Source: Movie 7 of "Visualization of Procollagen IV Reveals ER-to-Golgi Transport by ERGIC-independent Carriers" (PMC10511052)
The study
The authors tag the α1 chain of procollagen IV with a cysteine-free GFP, follow it live in human HT-1080 sarcoma cells on its way from the endoplasmic reticulum (ER) to the Golgi, and compare its carriers with those of a conventional secreted protein, α1-antitrypsin (α1AT). They also knock down candidate transport factors.

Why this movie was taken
It shows the comparison cargo, not procollagen. HT-1080 cells co-express GFP-α1AT (green, the secretory cargo) and mCherry-ERGIC53 (red, a cargo receptor that marks the ER-Golgi intermediate compartment, ERGIC); overlap of the two looks yellow. No knockdown is mentioned for this movie. Live fluorescence imaging, one merged panel. The printed clock runs from 06:36 to 07:09, apparently minutes:seconds, so 12 frames about 3 s apart; what time zero refers to is not stated. Whether a region was photobleached beforehand is also not stated. Scale bar 5 µm.

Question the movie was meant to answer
How are the GFP-α1AT signal and the ERGIC53 signal distributed relative to each other, particularly on small moving structures, over time?

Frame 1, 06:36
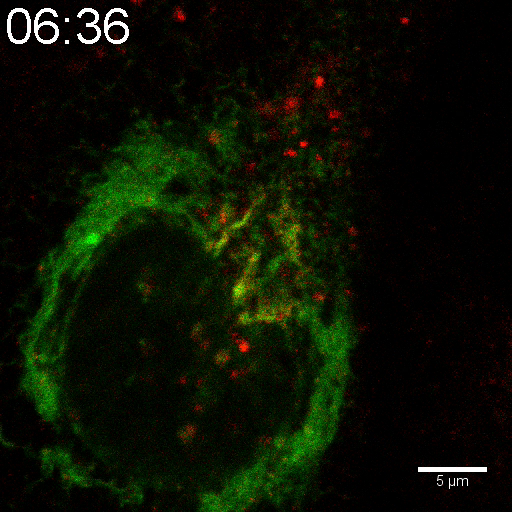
This HT-1080 cell is moving a soluble secretory protein, α1-antitrypsin, out of the ER. Newly folded α1AT normally leaves at ER exit sites, where COPII assembles, passes through the ERGIC and enters the Golgi. ERGIC53 is a lectin that cycles between these compartments and, in other work, acts as a receptor for α1AT: it binds the cargo in the ER, releases it further on, and returns in COPI carriers. The movie asks whether the small moving structures carry cargo and receptor together or only one of them.

At this moment the ER holds most of the GFP-α1AT, in dense membranes wrapped around the unlabelled nucleus and a fainter network beyond. Cargo has also reached the juxtanuclear region, where ribbon-like elements contain both α1AT and ERGIC53; these are probably Golgi with adjoining ERGIC, though no Golgi marker confirms it. The scattered puncta are mixed. Many, especially in the cytoplasm beyond the ribbons, are rich in ERGIC53 with little detectable α1AT, so they could be recycling carriers or ERGIC elements whose cargo is too dilute to see. A few, including some overlying the nuclear area, contain both. One frame cannot show which of them move, or in which direction.

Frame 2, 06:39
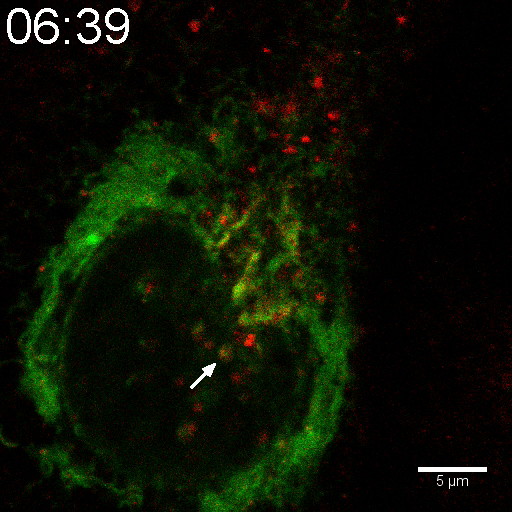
A structure carrying α1AT and ERGIC53 together has shifted slightly toward the juxtanuclear ribbons. The authors' arrow now marks it, over the nuclear area, and both signals stay together as it moves roughly 0.4 µm in 3 s. Nearby mixed puncta and the ribbons barely move, so this is not drift of the whole cell. Directed transport toward the Golgi, which in other cells runs on dynein and microtubules, would fit, but one short step could equally be random jostling.

A neighbouring punctum strong in ERGIC53, with no clear α1AT, shifts a similar distance in much the same direction. The two may share a track or local cytoplasmic movement, and a cargo-poor punctum is therefore not necessarily a carrier returning to the ER. Most of the outlying ERGIC53 puncta hold roughly their places, as relatively stationary ERGIC elements would. The ER still holds most of the α1AT; 3 s is too short to see net export.

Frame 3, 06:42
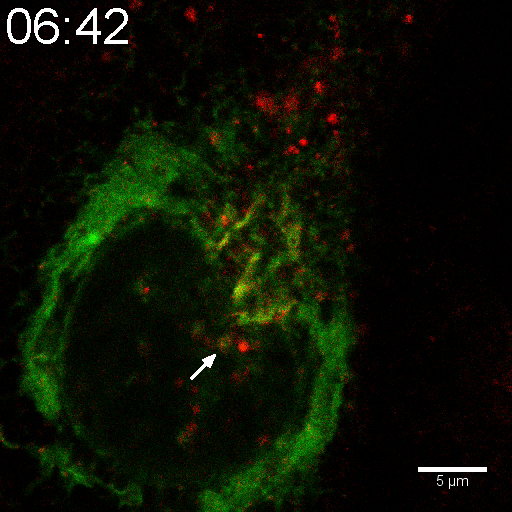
The arrowed carrier takes a second step toward the juxtanuclear ribbons, still holding α1AT and ERGIC53 together. It covers about 0.7 µm in 3 s, after roughly 0.4 µm in the previous interval, while the ribbons stay in place. Two successive steps in the same general direction make directed transport more likely than jostling, probably by dynein along microtubules. The average speed is modest for a motor, as pausing between runs would produce. The structure looks fainter and more diffuse, but a slight change of focus could explain that, so cargo loss cannot be inferred.

The neighbouring ERGIC53-rich punctum now moves a similar distance but away from the ribbons, closing on the carrier. That weakens my earlier suggestion of shared local movement. It could be a retrograde carrier or an ERGIC element wandering both ways; contact or fusion with the carrier is not visible. Some outlying ERGIC53 puncta also appear to shift, so not all are stationary.

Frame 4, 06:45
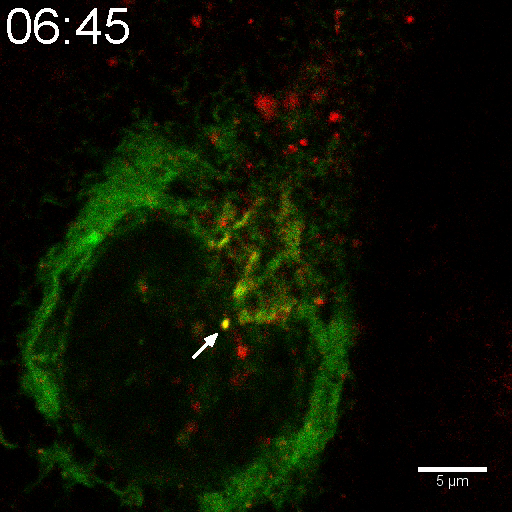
The arrowed carrier makes its longest step yet toward the juxtanuclear ribbons, still carrying α1AT and ERGIC53 together. If it is the same structure, it covers about 1.4 µm in 3 s, twice the previous step, and stops little more than 1 µm short of the nearest ribbon. An average near 0.5 µm/s is within the range for dynein-driven carriers in other cells, so motor transport now fits better than jostling, though no motor or microtubule is labelled.

Both signals become bright and compact at once. Return to focus explains that more simply than sudden loading, and supports focus rather than cargo loss behind the earlier dimming. A different carrier entering the focal plane cannot be fully excluded.

The ERGIC53-rich neighbour drifts slightly farther from the ribbons and is now over 2 µm from the carrier, giving no sign of fusion. The ribbons and ER cargo look essentially unchanged.

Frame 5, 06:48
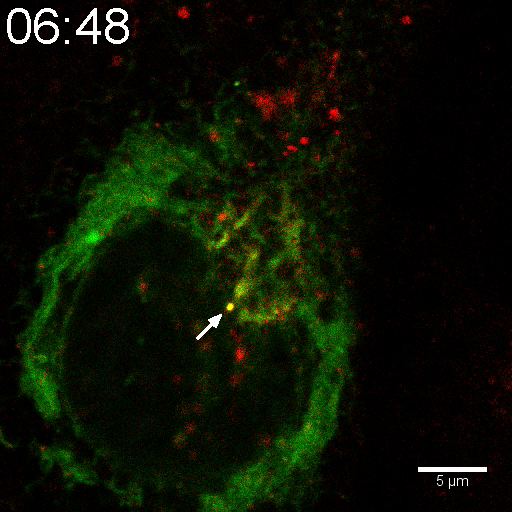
The α1AT carrier continues its run to the edge of the juxtanuclear ribbons, covering about 1.2 µm in 3 s, with cargo and ERGIC53 still together in one compact spot. The speed, near 0.4 µm/s, is close to that of the previous step, and the similar brightness makes it more likely that this is the same structure, now staying in focus. Sustained movement further favours motor transport, probably by dynein.

The carrier passes the tip of the nearest ribbon and approaches the swollen end of another, which also contains both proteins, so mere proximity does not mark its destination. A narrow gap remains, with no visible fusion or cargo transfer. At this resolution, receptor and cargo have not separated before arrival.

The ERGIC53-rich neighbour barely moves, so its earlier shifts look more like wandering than a retrograde run. A small α1AT punctum without detectable ERGIC53 appears in the outer cytoplasm. It could be a receptor-poor carrier or a piece of ER, and one frame cannot decide.

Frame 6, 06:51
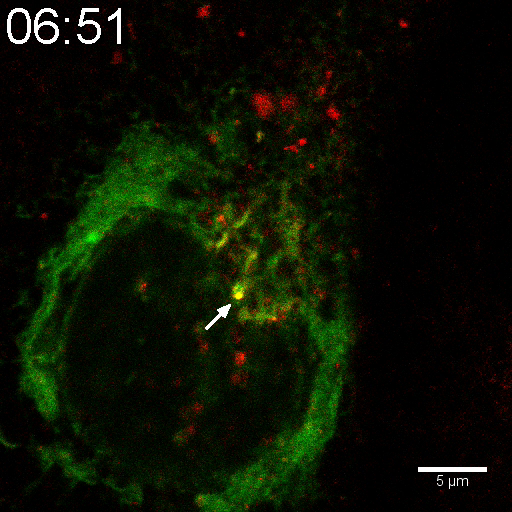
The α1AT carrier reaches the swollen end of the juxtanuclear ribbon, closing the narrow gap left at 06:48. It advances about 1 µm in 3 s, only slightly slower than before, so the run continues to the ribbon rather than ending short of it. Cargo and ERGIC53 arrive together, still in one compact, bright spot.

The carrier now overlaps the ribbon end, which could mean tethering, the start of fusion, or simply lying above or below it. The spot remains distinct, and neither protein visibly spreads along the ribbon, so membrane fusion and cargo delivery are not shown. The faint link between the ribbon end and the rest of the ribbon is as strong as at 06:48, so the arrival does not visibly pull on or break the membrane.

In the outer cytoplasm, the α1AT punctum has dimmed but probably persists about 0.6 µm from its former place, with at most weak ERGIC53. Such a short shift suits a spot on peripheral ER at least as well as a carrier under way. About 4 µm from it, a faint spot brightens into a distinct punctum containing both proteins, through loading, a carrier arriving or a rise into focus; nothing links the two.

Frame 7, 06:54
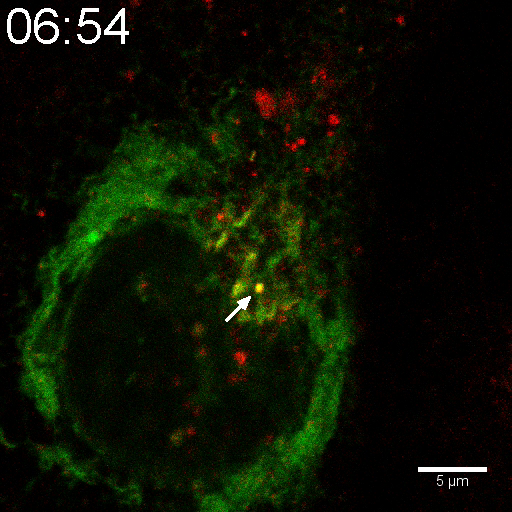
The α1AT carrier does not stay at the ribbon end. It leaves and travels about 1.6 µm further in 3 s, deeper into the juxtanuclear region, with cargo and ERGIC53 still together in one compact spot. The contact at 06:51 therefore looks more like passing by or brief tethering than full fusion: the ribbon end remains behind as a separate element containing both proteins. A brief exchange of some cargo cannot be ruled out. The speed, just over 0.5 µm/s, continues the motor-like run, but the carrier now veers sideways into the space between ribbons, perhaps on another microtubule or around the ribbon end.

In the outer cytoplasm, a short rod containing both proteins appears about 1.4 µm nearer the ribbons than the punctum that brightened at 06:51, stretched roughly along the line between them. A faint spot remains at the punctum's place. The rod could be a second carrier that left a resident ERGIC element there, or one that merely passed over it; in other cells, stationary cargo puncta release carriers in this way (PMC8750537). Either way it would bring α1AT and ERGIC53 inward together, if the link is right. The α1AT-only punctum nearby holds its place, and the largest ERGIC53-rich elements stay nearly in place.

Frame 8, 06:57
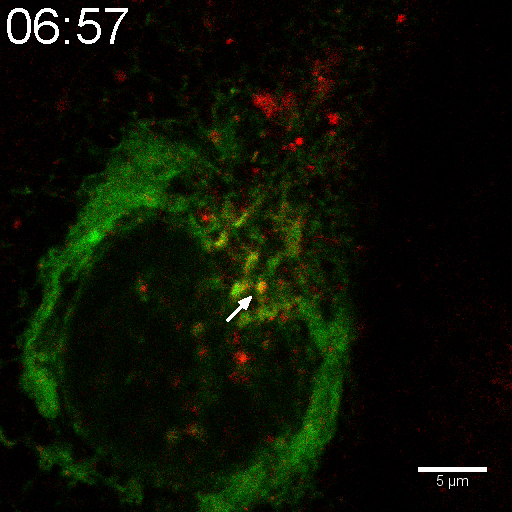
The α1AT carrier stops. After covering more than 1 µm in each of the last four intervals, it shifts only about 0.2 µm and stays between the ribbons. A pause this abrupt would fit tethering to nearby membranes or release of the motor from its track, and neither can be seen here. α1AT and ERGIC53 still share the structure, but it is dimmer and less compact. ERGIC53 looks relatively stronger than during the run only because both signals had then reached the top of the display range. The present proportion matches that at 06:39–06:42, before the run, so there is no evidence of sorting or cargo release, and a slight focus change explains the dimming most simply. The adjacent ribbons show no matching gain in α1AT.

The possible second carrier in the outer cytoplasm also stays put, so its inward transport remains unproven. Beside the upper ribbons, an ERGIC53-rich punctum with little α1AT probably moves about 1.1 µm toward the ER-rich side of the nucleus. A receptor carrier recycling to the ER would do this, but one step cannot establish it.

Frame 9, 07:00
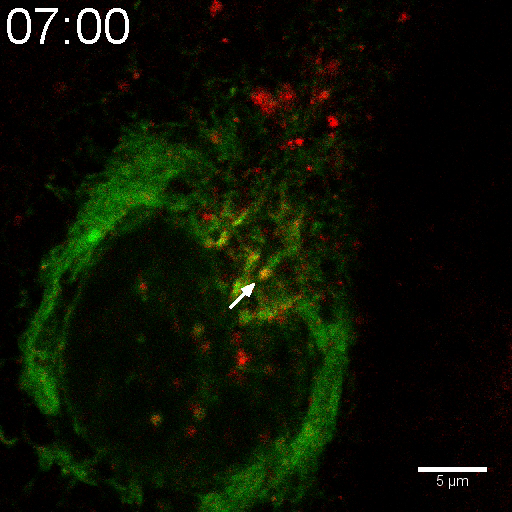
The α1AT carrier moves again after its pause, so the stop at 06:57 was not its final arrival. It advances about 1 µm in 3 s to the near end of another juxtanuclear ribbon and now abuts or overlaps it. This ribbon is rich in α1AT with comparatively little ERGIC53. Golgi membrane beyond the point where the receptor turns back would look like this, and so might a strand of ER, and no marker here separates them. Stop-and-go movement would fit a motor re-engaging its track or a brief tether letting go; ER-to-Golgi carriers elsewhere move this way and pause at stationary elements (PMC8750537). α1AT and ERGIC53 still share the carrier, which remains distinct, so docking is possible but fusion and cargo transfer are not shown.

A second structure containing both proteins, over the nuclear area, probably starts to run. It had crept only 0.2–0.3 µm per interval while separating from an ERGIC53-rich neighbour, and a compact, brighter spot now lies about 1.7 µm away. Its path is mostly sideways, only slightly nearer the ribbons.

The ERGIC53-rich punctum beside the upper ribbons hardly moves, which weakens the recycling suggestion. The possible second carrier in the outer cytoplasm is no longer distinct, leaving its fate unknown.

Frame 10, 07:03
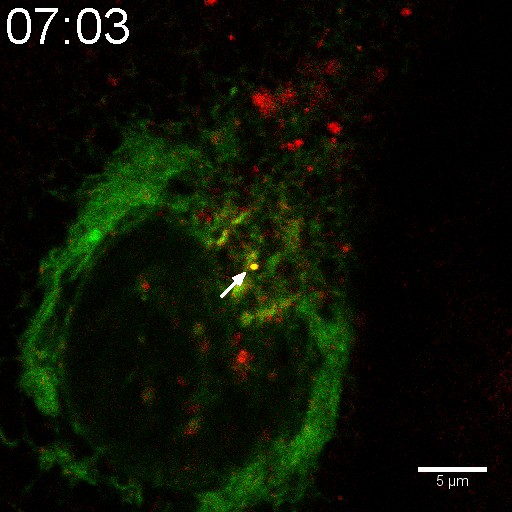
The α1AT carrier leaves the α1AT-rich ribbon end it touched at 07:00, so that contact did not end in full fusion. It moves about 0.9 µm in 3 s, partly back toward the nucleus, and now abuts or overlaps the neighbouring ribbon, which contains both proteins. A tether letting go, followed by a motor switching tracks or direction, could explain this; the carrier seems to be sampling the juxtanuclear membranes rather than heading straight for one.

The carrier is again bright and compact, with α1AT and ERGIC53 together. The dimming since 06:57 was therefore reversible, which favours a focus effect over cargo loss, although the spot is too bright to compare the two signals reliably. Neither ribbon shows a clear gain in cargo.

Over the nuclear area, the second mixed structure probably takes another long step, about 1.8 µm, in roughly the same direction and is dimmer at its end. Two steps near 0.6 µm/s make motor transport likely for it too, again with cargo and receptor together. It ends only about 0.8 µm nearer the ribbons, so its destination is unclear. Most large ERGIC53-rich elements hold their places, though one of the brightest creeps about 0.4 µm inward.

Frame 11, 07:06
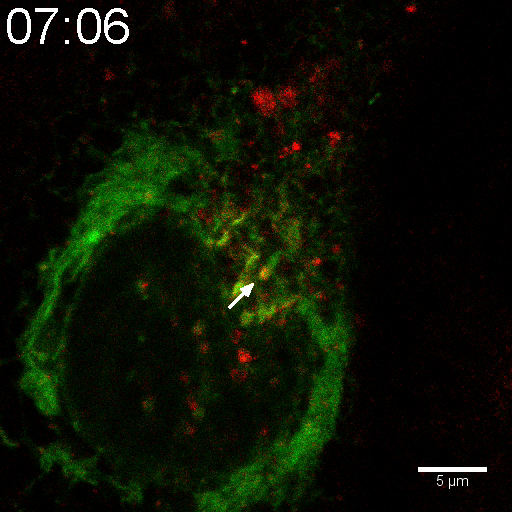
The α1AT carrier returns to the near end of the α1AT-rich ribbon it touched at 07:00, moving about 0.9 µm in 3 s. Repeated contact with the same membrane suggests a preferred docking site, or simply a short shared track on which a motor moves it back and forth. α1AT and ERGIC53 remain together in a dimmer, broader structure. Their proportion is the same as at 06:57 and 07:00, and as before the run, so receptor and cargo have not visibly sorted. The dimming could be a focus shift, as the earlier one probably was. Fusion is not excluded, but the ribbon shows no convincing gain in cargo. The ribbon it left is intact and still contains both proteins.

The second mixed structure, over the nuclear area, slips back about 0.7 µm, so its run has ended or reversed.

In the outer cytoplasm, a short double spot of α1AT appears without detectable ERGIC53. It could be peripheral ER or a post-Golgi secretory carrier, which would be expected to lack this receptor; its origin is not visible. Most large ERGIC53-rich elements again hold their places, but the bright one that crept inward at 07:03 moves another 0.6 µm the same way, so these elements are not all fixed.

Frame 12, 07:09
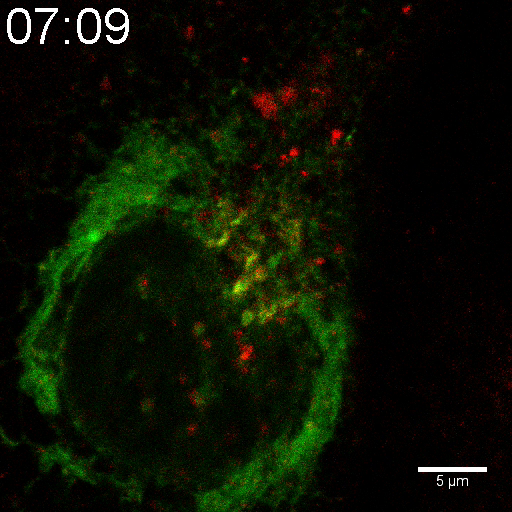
The α1AT carrier ends the movie among the ribbons without visible delivery. A dim patch containing ERGIC53 and some α1AT, probably the same carrier, lies about 0.4 µm from the 07:06 position, away from the α1AT-rich ribbon end and back toward the neighbouring ribbon touched at 07:03. It adjoins that ribbon but remains a separate local peak, most clearly in ERGIC53. The authors no longer mark it. The dimming could be partial delivery or a drop out of focus; the nearby ribbon end gains no α1AT beyond its earlier variation, so nothing here supports fusion. Up to here, cargo and receptor have travelled together for about 30 s without clear separation, as a shared ER-to-Golgi carrier would.

In the outer cytoplasm, the α1AT-only double spot probably reappears about 3.3 µm further in, beside an ERGIC53-rich element but not overlapping it. A speed near 1.1 µm/s fits a motor-driven carrier better than peripheral ER, while inward travel weakens, without excluding, my post-Golgi secretory suggestion. The stationary α1AT punctum elsewhere in the outer cytoplasm is still there, as is the second mixed structure over the nuclear area. The ER still holds most of the α1AT.

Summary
This HT-1080 cell exports α1AT from the ER, which holds most of it throughout. In other work, COPII sites load such cargo, ERGIC53 helps to capture it, and carriers bring it through the ERGIC to the Golgi. Here one small carrier containing both α1AT and ERGIC53 starts over the nuclear area. It moves slowly from 06:36 to 06:42, then at about 0.35–0.5 µm/s to the juxtanuclear ribbons, which it reaches at 06:51. That run fits motor transport, probably dynein on microtubules, though neither is labelled. The carrier does not visibly merge on first contact. It passes between ribbons by 06:54, pauses at 06:57, then moves back and forth between neighbouring ribbons from 07:00 to 07:06. At 07:09 a dimmer patch, probably the same carrier, adjoins a ribbon but remains a separate peak. Neither ribbon gains measurable α1AT, so fusion and cargo delivery are unproven. A second mixed structure over the nuclear area probably takes two steps of about 1.7–1.8 µm (06:57–07:03), mostly sideways to the ribbons, then slips back. Most large ERGIC53-rich elements in the outer cytoplasm stay roughly in place with little detectable α1AT, though one moves about 1 µm inward between 07:00 and 07:06.

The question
The movie answers this partly. It shows clearly that α1AT and ERGIC53 can travel in the same small structure: they stay together at 06:45, 06:54 and 07:00, with no resolved separation while the carrier can be followed. Their proportion is the same before the run (06:39–06:42) as in the later dim frames (06:57, 07:00, 07:06), so no sorting of receptor from cargo is detected; in the brightest frames the signals are saturated and cannot be compared. The second mixed structure probably also moves with both. The ribbons also contain both, in varying proportion. Overlap is not general: the ER is rich in α1AT with little ERGIC53, many puncta are ERGIC53-rich with little α1AT (all frames), and a few peripheral structures show α1AT with little or no ERGIC53 (a small punctum from 06:48 on; a moving double spot at 07:06 and 07:09). One well-tracked carrier and one probable one cannot say how common shared transport is. Overlap at this resolution does not prove that the proteins share a membrane compartment, or that ERGIC53 binds the cargo.

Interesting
First, the carrier contacts ribbons and leaves again (06:51–07:06). This could be reversible tethering or brief, partial exchange; simple passing above or below is possible. Stop-and-go movement with stops at stationary elements is known for ER-to-Golgi carriers (PMC8750537). The movement is fairly certain, the contact uncertain. Fast volumetric imaging with a cis-Golgi marker, with and without depletion of a tether such as p115 or GM130, would test it.

Second, large ERGIC53-rich elements with little α1AT persist in the outer cytoplasm. They could be ERGIC depleted of cargo, or lysosomes retaining acid-resistant mCherry. Their persistence is clear, their identity unknown. Staining endogenous ERGIC53 and LAMP1 would separate these, and synchronised cargo release would show whether they receive α1AT.

Third, a compact α1AT-rich spot stays in the perinuclear ER from 06:36 to 07:09, at nearly constant brightness and without ERGIC53 above the surrounding ER. It could be an export domain, retained or aggregated cargo, or just stacked membrane. Confidence in any of these is low. Photobleaching, Sec31 labelling and a general ER marker would distinguish them.

